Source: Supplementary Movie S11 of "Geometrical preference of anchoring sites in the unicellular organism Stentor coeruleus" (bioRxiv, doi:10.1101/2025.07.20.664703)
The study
The authors put single Stentor cells in thin (quasi-2D) agarose chambers with walls and corners of different shapes, and film how they swim and where they attach. Stentor is a single cell that alternates between free swimming and anchoring by a holdfast at its posterior end. It swims mainly with a band of cilia at its anterior end.

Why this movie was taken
It is one of two movies (with S10) showing a swimming cell at a 30-degree corner of a structured chamber. One untreated cell, collected from a river and cultured, is filmed in brightfield under dim red light to avoid light responses. There is no fluorescent marker; the cell appears dark on grey. Single panel. Chamber recordings were made at 4 frames per second, and the movie plays at 2× speed; no clock is printed. Scale bar 0.5 mm. The faint lines are probably chamber boundaries, but they are not labelled in the frames.

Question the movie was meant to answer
How do the cell's path, orientation and body shape behave around an encounter with the corner?

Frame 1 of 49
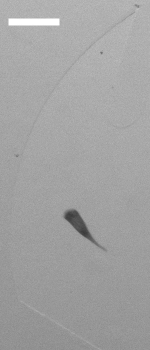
The subject is one Stentor coeruleus, a single giant cell whose body is patterned from front to back. In this species the broad anterior carries a spiral band of membranelles, bundled cilia that provide most of the swimming thrust and, in an anchored cell, the feeding current. Rows of shorter cilia run along the body, and the posterior tapers to the holdfast. Two cortical fibre systems set its shape: calcium-triggered myonemes can shorten the cell within milliseconds, while microtubule ribbons support a far slower re-extension, with a time constant near 16 s from contracted to swimming shape (PMC9663998). Ciliary reversal can also back a cell away from an obstacle.

The chamber asks what this machinery does when walls converge: whether the cell turns, reverses, contracts, or stays and begins to attach.

At this moment the cell is neither contracted nor opened into the trumpet of a feeding, anchored cell. It is an elongated, club-like cone a little under 0.6 mm long with its tail drawn out thin, a form that fits free swimming. Its blunt anterior faces the curved boundary and its tail trails into open fluid, touching no visible wall, so anchorage to a side wall is unlikely. The sharp corner is probably where the faint boundaries meet, about 2 mm beyond the cell. One frame cannot show speed or direction, so forward swimming is inferred from posture.

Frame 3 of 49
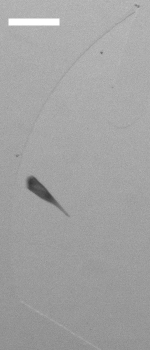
The cell is swimming forward, confirming what its posture suggested. Its blunt anterior leads and the drawn-out tail follows close to the body axis, so the membranellar band and body cilia are probably beating in their forward mode. The cell advances about 0.5 mm, roughly one body length, in two nearly equal steps. That is about 1 mm/s if every 4-per-second frame was kept. At this size and speed viscous drag stops a cell almost as soon as thrust fails, so the even pace points to sustained ciliary beating rather than coasting.

Body length barely changes, which argues against myoneme contraction. The anterior outline changes and the slightly bent tail straightens, probably because the cell is rolling about its long axis as swimming Stentor do, though small bends could contribute.

The anterior now lies about 0.1 mm from the faint curved wall, without visible contact, and the cell has neither slowed nor clearly turned.

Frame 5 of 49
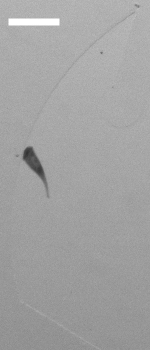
The cell meets the curved wall and turns along it without backing away. Its path, first aimed obliquely at the wall, bends to run beside it toward the probable corner, while the body axis rotates roughly 20 degrees. One side of the anterior is at the faint boundary in both new frames, so contact is likely but not resolved. Thrust from the membranellar band, still pointed partly into the wall, is probably deflected into sliding; contact and near-wall drag could turn the cell without any sensory decision, though an active change in beating is possible.

The anterior advances about 0.3 mm, against 0.5 mm before, so the cell has slowed to roughly 0.6 mm/s at 4 frames per second. Length stays near 0.58 mm, and the cell neither stops nor reverses, which argues against myoneme contraction or a ciliary avoiding reaction.

The anterior face, nearly square earlier, now slants back on the wall side, so a partial roll has probably turned the oral region toward the wall. The tail swings further than the front, bowing the body with its concave side toward the wall. This may be active bending, drag on the flexible tail, or rolling that reveals an existing curve.

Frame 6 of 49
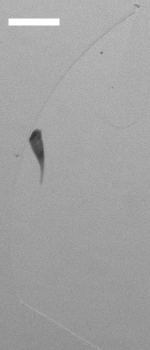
The cell is now sliding along the wall toward the corner, with its ciliary drive still running forward. Its anterior advances about 0.2 mm on a course nearly parallel to the boundary, or roughly 0.8 mm/s at 4 frames per second. The slowing at first encounter therefore did not lead to a stop, and some speed may have returned.

The body turns a further 15–20 degrees in the same direction, yet its axis still points obliquely into the wall, with one shoulder of the anterior at or almost touching it. Heading thus lags behind travel. That fits thrust pressing the front against a surface that redirects it while the tail swings into line, although uneven ciliary beating could add to the turn.

The body stays bowed toward the wall, and its slanted anterior face and darker mid-body patch keep the same side, so the cell has rolled little in this step. A steadily swimming cell in the companion movie S10 shows its slanted face on the same side about every 1.5 s, so an unseen full turn within one frame is unlikely, and rolling is a weaker explanation for the bow. Length remains near 0.58 mm, with no sign of contraction.

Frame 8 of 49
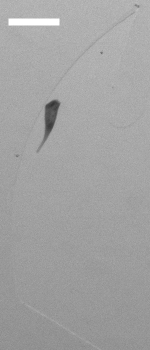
The cell keeps following the wall toward the probable corner, its forward ciliary drive uninterrupted. Its front advances about 0.34 mm in two nearly equal steps, roughly 0.7 mm/s at 4 frames per second, so the speed recovery suggested earlier was not sustained: the cell moves steadily, but slower than in open fluid. The anterior still points some 20 degrees into the wall, with one shoulder at the boundary. Misdirected thrust alone would cost little speed at that angle, so near-wall drag or weaker beating probably contributes.

The overall body axis turns about 25 degrees further, more in the first step than the second, as the cell tracks the curving wall. The tail swings closer to the wall and now lies nearly along the travel direction. The cell remains bowed, consistent with drag drawing a flexible tail into line behind the front, though active bending remains possible. The slanted face of the anterior has stayed on the wall side since contact, about 1 s, long enough for the steady swimmer of movie S10 to turn it to the opposite side. Rolling is therefore probably arrested beside the wall.

The tail tip advances with the body, arguing against attachment, and length stays near 0.58 mm, without visible contraction.

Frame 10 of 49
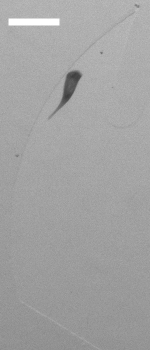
The cell keeps swimming forward along the wall into the narrowing wedge, with nothing yet to suggest that it responds to the corner itself. Its front advances about 0.36 mm, or 0.7 mm/s at 4 frames per second, and the second step is slightly longer than the first. The membranellar band is therefore probably still beating forward at near-constant output. The anterior is about 0.85 mm from the probable apex, with one shoulder at the wall and the other well clear of the faint opposing boundary, so only one wall is likely to be in contact.

The body axis turns another 10 degrees or so, about matching the curve of the wall. The front still points obliquely into the wall while the tail lies along the path, so the bow persists, and the slanted anterior face stays on the wall side although its slant begins to ease. This nearly steady posture supports continuous steering by wall contact and drag over a discrete turning response, though sustained asymmetric beating could look the same. Body length stays near 0.59 mm and the tail tip keeps moving, with no sign of contraction, reversal or attachment.

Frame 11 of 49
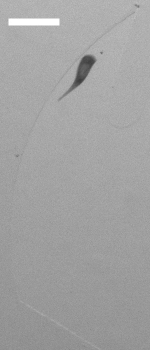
The cell is still driving forward into the wedge, and it keeps its pace as the space ahead narrows. Its front advances about 0.21 mm, roughly 0.8 mm/s at 4 frames per second, at the upper end of its speeds along the wall, with the probable apex now about 0.6 mm ahead. The membranellar band is therefore probably still beating at full forward output.

A thin gap, at most about 0.02 mm and near the limit of resolution, may now separate the leading shoulder from the wall. That is about the length of a membranelle, so unresolved cilia could still touch or push fluid against the agarose. If the gap is real, firm body contact is not needed at every moment to keep the cell on course, and near-wall flow or asymmetric beating gains some weight.

The front turns about 5 degrees and the tail roughly 10, slightly deepening the bow toward the wall. The darker mid-body patch keeps its place, but the anterior face, long slanted back on the wall side, is squaring off. A slow partial roll has therefore probably resumed. Length remains near 0.59 mm, with no contraction.

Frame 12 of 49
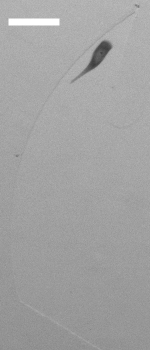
The cell keeps driving forward, now less than a body length from the apex, without slowing, stopping or reversing. Its front advances about 0.22 mm, roughly 0.85 mm/s at 4 frames per second, so the membranellar band probably still beats at steady forward output. The probable apex is about 0.4 mm ahead, and the faint opposite boundary is about one cell-width from the other shoulder.

A gap of about 0.02 mm is now clearer beside the leading shoulder, and the front turns another 8–10 degrees away from the wall. Steady firm contact is thus less likely to be steering the cell. Near-wall flow, unresolved ciliary contact or asymmetric beating could do it. The tail turns only about half as much, so the bow relaxes slightly. The anterior face is now almost square to the axis, consistent with the cell rolling again as its shoulder leaves the wall. Length stays near 0.58 mm, without contraction.

The dark spot now within the cell outline is not a food vacuole: it lay ahead of the cell before and has not moved, so the cell is passing over or under stationary debris.

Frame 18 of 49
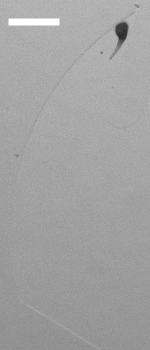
The cell reaches the corner and stalls there, then swings its tail round and begins to bend its front part over. Its front slows sharply and stops within about two frames, roughly 0.2 mm from the probable apex. The wedge there is about one head-width wide and the anterior lies within some 0.02 mm of both boundaries, so the converging walls probably block it, although contact is not resolved.

With the front held, the tail swings away from the curved wall, turning the body axis about 25 degrees, opposite to its earlier turn. Continued ciliary thrust pivoting about the trapped front could do this, as could altered beating.

Projected length falls from about 0.58 to 0.43 mm, mostly in the last two steps, while the broad part grows rounder and darker. Contraction at nearly constant volume should widen the body, but its width barely changes and its projected area falls by about a third. The broad part is therefore probably bending or tilting out of the focal plane, with the overlap darkening it. Some real shortening may add to this, but a millisecond whole-cell myoneme twitch does not fit the gradual change or the tail that stays drawn out. The tail tip swings and then moves toward the head, so the holdfast is not anchored, and no backward swimming is visible yet.

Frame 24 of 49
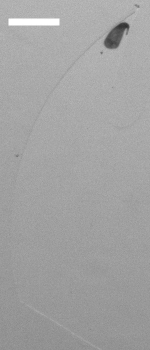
The cell is turning around in the corner by folding back on itself, so its anterior now points out of the wedge. The broad front first looks nearly round beside the tail, then emerges past it on the side of the curved wall. By the end the body is a hairpin, with the anterior aimed almost opposite to its entry heading and the thin tail hooked over behind it.

The bend stays near where the front stalled while the anterior moves out, speeding up to about 0.2 mm/s at 4 frames per second. The tail tip meanwhile travels about 0.3 mm toward the corner, so it is not anchored. The cell is leaving head first, which argues against backing out by ciliary reversal. Uneven shortening of myonemes could have bent the flexible body, with renewed membranellar thrust drawing it around, although thrust-driven buckling remains possible.

The projected area shrinks further and then recovers to about 90% of its entry value as the anterior comes round. A fold passing partly out of the focal plane explains this quick recovery better than contraction, whose reversal usually takes many seconds, although some real shortening may be hidden in the fold.

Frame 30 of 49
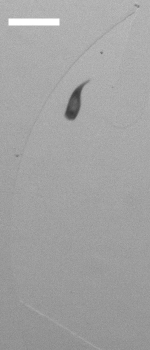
The cell has turned around and swims head first out of the wedge, unfolding as it goes. Its anterior advances about 0.8 mm, speeding up from roughly 0.25 to 0.75 mm/s at 4 frames per second, near its earlier wall-following speed. Inertia is too weak for a build-up lasting over a second, so thrust from the membranellar band is probably recovering, drag is falling as the body straightens and the wedge widens, or both.

The tail tip stays almost in place at first while the hook opens, then trails at nearly the speed of the front, so no lasting attachment formed. Drag on the trailing tail could pull out the bend. The body slims, and its visible length along the curve reaches about 0.51 mm as the hook opens, then eases back to 0.49 mm. It is thus shorter than the 0.58 mm of entry, and the loss is mainly in the thin tail. With the body almost unfolded, this points to real shortening rather than foreshortening, though tilt could contribute.

The gap to the curved wall grows to about 0.2 mm, so the cell is not hugging it at this stage.

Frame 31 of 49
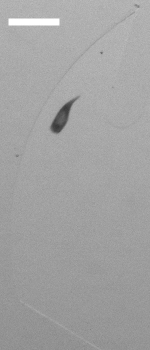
The cell is swimming forward out of the wedge at a steady pace, with its body still straightening after the turn. Its front advances about 0.2 mm, roughly 0.8 mm/s at 4 frames per second, and the tail tip keeps up. Thrust has therefore probably settled near its wall-following level, though the speed is still a little below that first seen in open fluid.

The body axis turns another 8–10 degrees, bringing the anterior toward the curved wall, and the gap narrows to about 0.15 mm. No wall contact explains this turn. Asymmetric ciliary beating or the remaining bend could steer it; a helical swimming path is also possible, although the dark patch near the front shows no clear roll. The front travels obliquely to its own axis, as expected if the curved body is still swinging into line. Length stays near 0.49 mm, so straightening proceeds without measurable re-extension here.

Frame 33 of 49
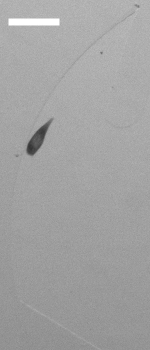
The cell meets the curved wall again, this time on its way out, and is redirected along it without stopping. It first turns about 12 degrees further toward the wall and advances 0.2 mm obliquely, closing the gap to about 0.05 mm. It then swings back by a similar angle, reaching within about 0.01 mm of the boundary, so its front travels nearly parallel to it and away from the corner. The front slows from roughly 0.8 to 0.6 mm/s at 4 frames per second, much as at first encounter.

Near-wall drag, deflected thrust or unresolved ciliary contact could explain both slowing and turning. The return swing also fits a helical path or alternating asymmetry in beating, so wall steering is likely but not proven.

The tail tip keeps moving and the body is now almost straight, completing most of the unfolding. Yet its length along the curve falls to about 0.46 mm, so the body is shortening slowly even as it straightens. The cell shows no rapid contraction, reversal or attachment.

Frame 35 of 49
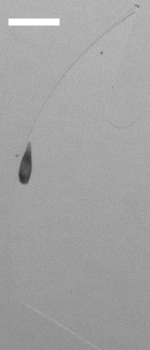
The cell keeps swimming forward along the curved wall, away from the corner, while its tail swings in to bring the body parallel. Its front advances about 0.14 mm in each of two even steps, roughly 0.6 mm/s at 4 frames per second, so ciliary thrust is sustained but has not regained its open-fluid speed, probably because of near-wall drag.

The body axis turns about 25 degrees, more in the first step, and passes from pointing into the wall to lying along it or very slightly outward. That exceeds the wall's own bend over this distance. On entry the front stayed angled into the wall, so the same boundary does not impose one fixed posture. Drag aligning the rear could explain the swing, but asymmetric beating or a helical path remains possible.

The tail tip is now at or beside the wall yet keeps moving, so it is not anchored. Length eases from about 0.46 to 0.44 mm though the body is straight, favouring slow, lasting shortening over residual folding.

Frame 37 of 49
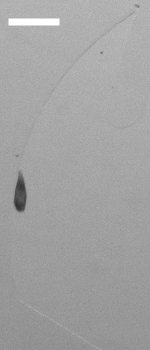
The cell keeps cruising head first along the curved wall, away from the sharp corner, at a nearly constant speed. Its front advances about 0.14 mm in each of two equal steps, close to 0.55 mm/s at 4 frames per second, so ciliary thrust is steady but has not regained its entry speed. Wall drag may hold it down. A lasting drop in beating after the corner is also possible.

The body turns only 6–7 degrees, in the sense the wall curves, and ends roughly parallel to the boundary. The tail drifts toward the wall more than the front does, as it would if drag were still aligning the rear. The earlier large swing has thus died away, which weakens a strong helical path. The darker front shoulder stays mostly on the wall side, so no full roll is evident.

Length is now about 0.43 mm, without re-extension, and the moving tail tip rules out anchorage.

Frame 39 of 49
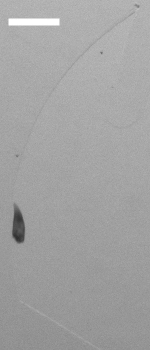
The cell keeps swimming head first along the curved wall, away from the sharp corner, with its forward ciliary drive intact. Its front advances about 0.16 and then 0.14 mm, roughly 0.6 mm/s at 4 frames per second, so speed has neither recovered nor clearly dropped.

The body axis turns about 7 degrees further, so the anterior points slightly away from the wall while the cell still travels along it. The tail tip drifts in to the faint boundary but moves with the body, so it is not anchoring. On entry the anterior pointed into the wall, so steady pushing against it is unlikely to be what keeps the cell there now. Near-wall flow, drag on the tail or asymmetric beating could do so.

The anterior margin becomes slanted and notched on the wall side, and the body bows slightly, concave toward the wall. The slant has deepened on this one side for about a second, whereas the steady swimmer in movie S10 alternates sides in under a second. The cell has therefore probably stopped its regular rolling, keeping the oral side toward the wall as it did on entry; a small roll or real tilting of the oral end could deepen the slant. Length is about 0.42 mm, still declining slowly, with no re-extension.

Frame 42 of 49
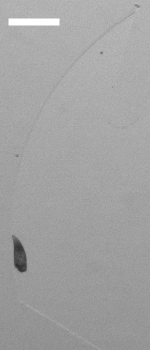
The cell is braking while still in its forward swimming posture, probably because ciliary thrust is weakening. Its front advances about 0.14, then 0.09, then 0.05 mm per step, so speed falls from roughly 0.6 to 0.2 mm/s at 4 frames per second. With negligible inertia, this gradual slowing follows a changing balance of thrust and drag. The next probable boundary is still some 0.3 mm ahead and the space is wide, so the front is not visibly wedged as it was in the sharp corner. Weaker or partly reversed membranellar beating fits best, though added drag from the wall or the chamber's floor or roof is possible.

The tail tip, close to the wall, slows with the front. A tethered tail should stretch the body, but length instead falls about 5%, so anchorage is not evident. The bow toward the wall deepens slightly and the front turns 6–7 degrees away, perhaps through mild graded contraction. The oral notch keeps its side, so any roll has nearly ceased.

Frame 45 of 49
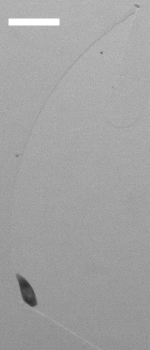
The cell resumes forward swimming after its brief slowdown and reaches the second boundary head first, just past the blunt corner where that boundary meets the curved wall. Its front advances about 0.08, then 0.14 and 0.14 mm, so speed rises from roughly 0.3 to 0.57 mm/s at 4 frames per second. The earlier braking was therefore a passing dip rather than the start of a stop or attachment. Recovery within about half a second, before the new wall was reached, fits membranellar thrust weakening briefly and then returning, though a passing rise in drag is possible.

The body axis turns about 15 degrees, mostly in the last step as the front reaches the boundary, and toward the direction of that wall. Contact or near-wall flow probably helps redirect it, as at the first encounter, but asymmetric beating could contribute. The tail leaves the curved wall and keeps pace, ruling out anchorage. Length is about 0.39 mm, a little less than during the dip, without rapid contraction or re-extension.

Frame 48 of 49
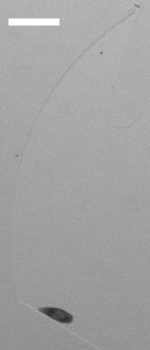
The cell rounds the blunt corner without stopping and swims head first along the second wall. Its front advances about 0.13–0.14 mm in each of three steps, near 0.55 mm/s at 4 frames per second, so forward ciliary thrust continues unbroken. In the sharp corner the front stalled and the cell folded to get out; here the wide angle leaves room to turn with little bending.

The body axis turns about 25, then 16, then 4 degrees, fading as the tail swings in and the flank comes to lie along the wall. Such a decaying turn fits wall contact and drag, though asymmetric beating could contribute. The axis overshoots the wall's direction by roughly 10 degrees, so the anterior points slightly outward, the posture seen earlier along the curved wall.

The tail tip reaches the boundary but keeps pace, so it is not anchored. Length is about 0.38 mm, with no re-extension to the entry length; sustained partial contraction is likely, though tilt could contribute.

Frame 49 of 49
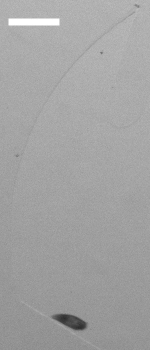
The cell ends the movie still swimming head first along the second wall, now on a steady heading. Its front and tail tip both advance about 0.15 mm, near 0.6 mm/s at 4 frames per second, so ciliary drive continues and the holdfast is not attached. The body axis barely turns, completing the decay of the blunt-corner turn. The anterior still points roughly 12 degrees outward and the cell may drift slightly from the wall, so it is not pushing itself into the surface. It may soon leave, unless near-wall flow or asymmetric beating holds it there.

Length is about 0.38 mm, against 0.58 mm on entry. Recovery from a single twitch takes many seconds (PMC9663998), but this cell shortened gradually after unfolding from the corner, mostly in its tail, which suggests sustained slow contraction. Tilt could contribute but would need about 0.44 mm of height to explain everything, more than the 0.3 mm depth of similar agarose chambers (PMC9663998).

Overall, the narrow corner stalled this cell, and it escaped by folding its flexible body and leaving head first as a shorter, slower cell that then kept to the walls, without visible backing, a rapid twitch or lasting attachment. Whether wall forces or active ciliary control shaped that turn remains unresolved.

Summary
Stentor swims with its anterior membranellar band and body cilia, while contractile myonemes and microtubule ribbons set its shape. Times assume every 4-per-second frame was kept. The elongated, probably rolling cell swam head first at roughly 1 mm/s, met the curved wall at about 0.75 s and followed it at 0.6–0.85 mm/s with its rolling apparently arrested. At about 3.25 s its front stalled some 0.2 mm from the probable apex, close to both walls. By 5.75 s it had folded into a hairpin, partly out of plane, with its anterior facing out, and by 7.25 s it was swimming out head first at about 0.75 mm/s, unfolding. It met the curved wall again near 8 s and followed it at about 0.6 mm/s, slowed briefly around 10 s, recovered, and rounded the blunt corner at 11–12 s. Sustained forward ciliary thrust probably drove most of this path, with walls, drag and a flexible body helping to redirect it. Length fell from 0.58 to 0.38 mm, and no lasting attachment formed.

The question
The movie answers partly. The path is clear: deflection along the curved wall on entry (frames 4–12), a stall (from 14), a fold (17–24), head-first exit (24–30), then wall-following that lasted to the end (33–49). Orientation first tracked the wall with the anterior angled into it, then nearly reversed within about 2 s. Shape changed from a long, thin-tailed cone to a hairpin (frame 24), then to a straighter body about a third shorter (frames 37–49). The shrinkage in the corner was mainly foreshortening in the fold; the later, lasting shortening is probably real. No backward swimming, rapid twitch or anchorage was visible. In the companion movie S10 a cell entering the same corner backed out slowly, re-extended to about 0.6 mm and swam off at about 0.9 mm/s, so the corner does not impose one response. The cause of the turn remains open: active bending, altered ciliary beating and thrust-driven buckling all fit, and cilia are unresolved.

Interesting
1. The cell kept shortening after it left the corner, from 0.49 mm (frame 30) to 0.43 (37) and 0.38 (49). The thin tail shortened most, while the anterior stayed about as wide. Slow posterior myoneme contraction could do this. In movie S3 a wall-following cell also shortens, from about 0.45 to 0.3 mm over a minute, so this may be the start of a lasting state, perhaps a step toward settling. Shortening is fairly certain and its cause is not; tilt alone is unlikely. Side-view and calcium imaging with longer recordings would test it.

2. Forward speed dipped to 0.2 mm/s and recovered within about a second (frames 39–45), before the next wall. Membranellar output may fluctuate spontaneously. Confidence is moderate for the dip, low for the cause, since drag could rise near a surface. High-speed imaging of the cilia with tracer beads would separate these.

3. The slanted, probably oral side faced the wall both on entry (frames 4–10) and on exit (35–45), each time for longer than the roughly 1.5 s in which the S10 swimmer rolls once. Loss of rolling may let an asymmetric anterior hold the cell at a wall, although the anterior pointed into the wall on entry and parallel or outward on exit. The arrest is fairly clear, its role is a guess. Wall contact may stop the roll rather than follow from it. Many cells tracked with roll measured before contact would test this.

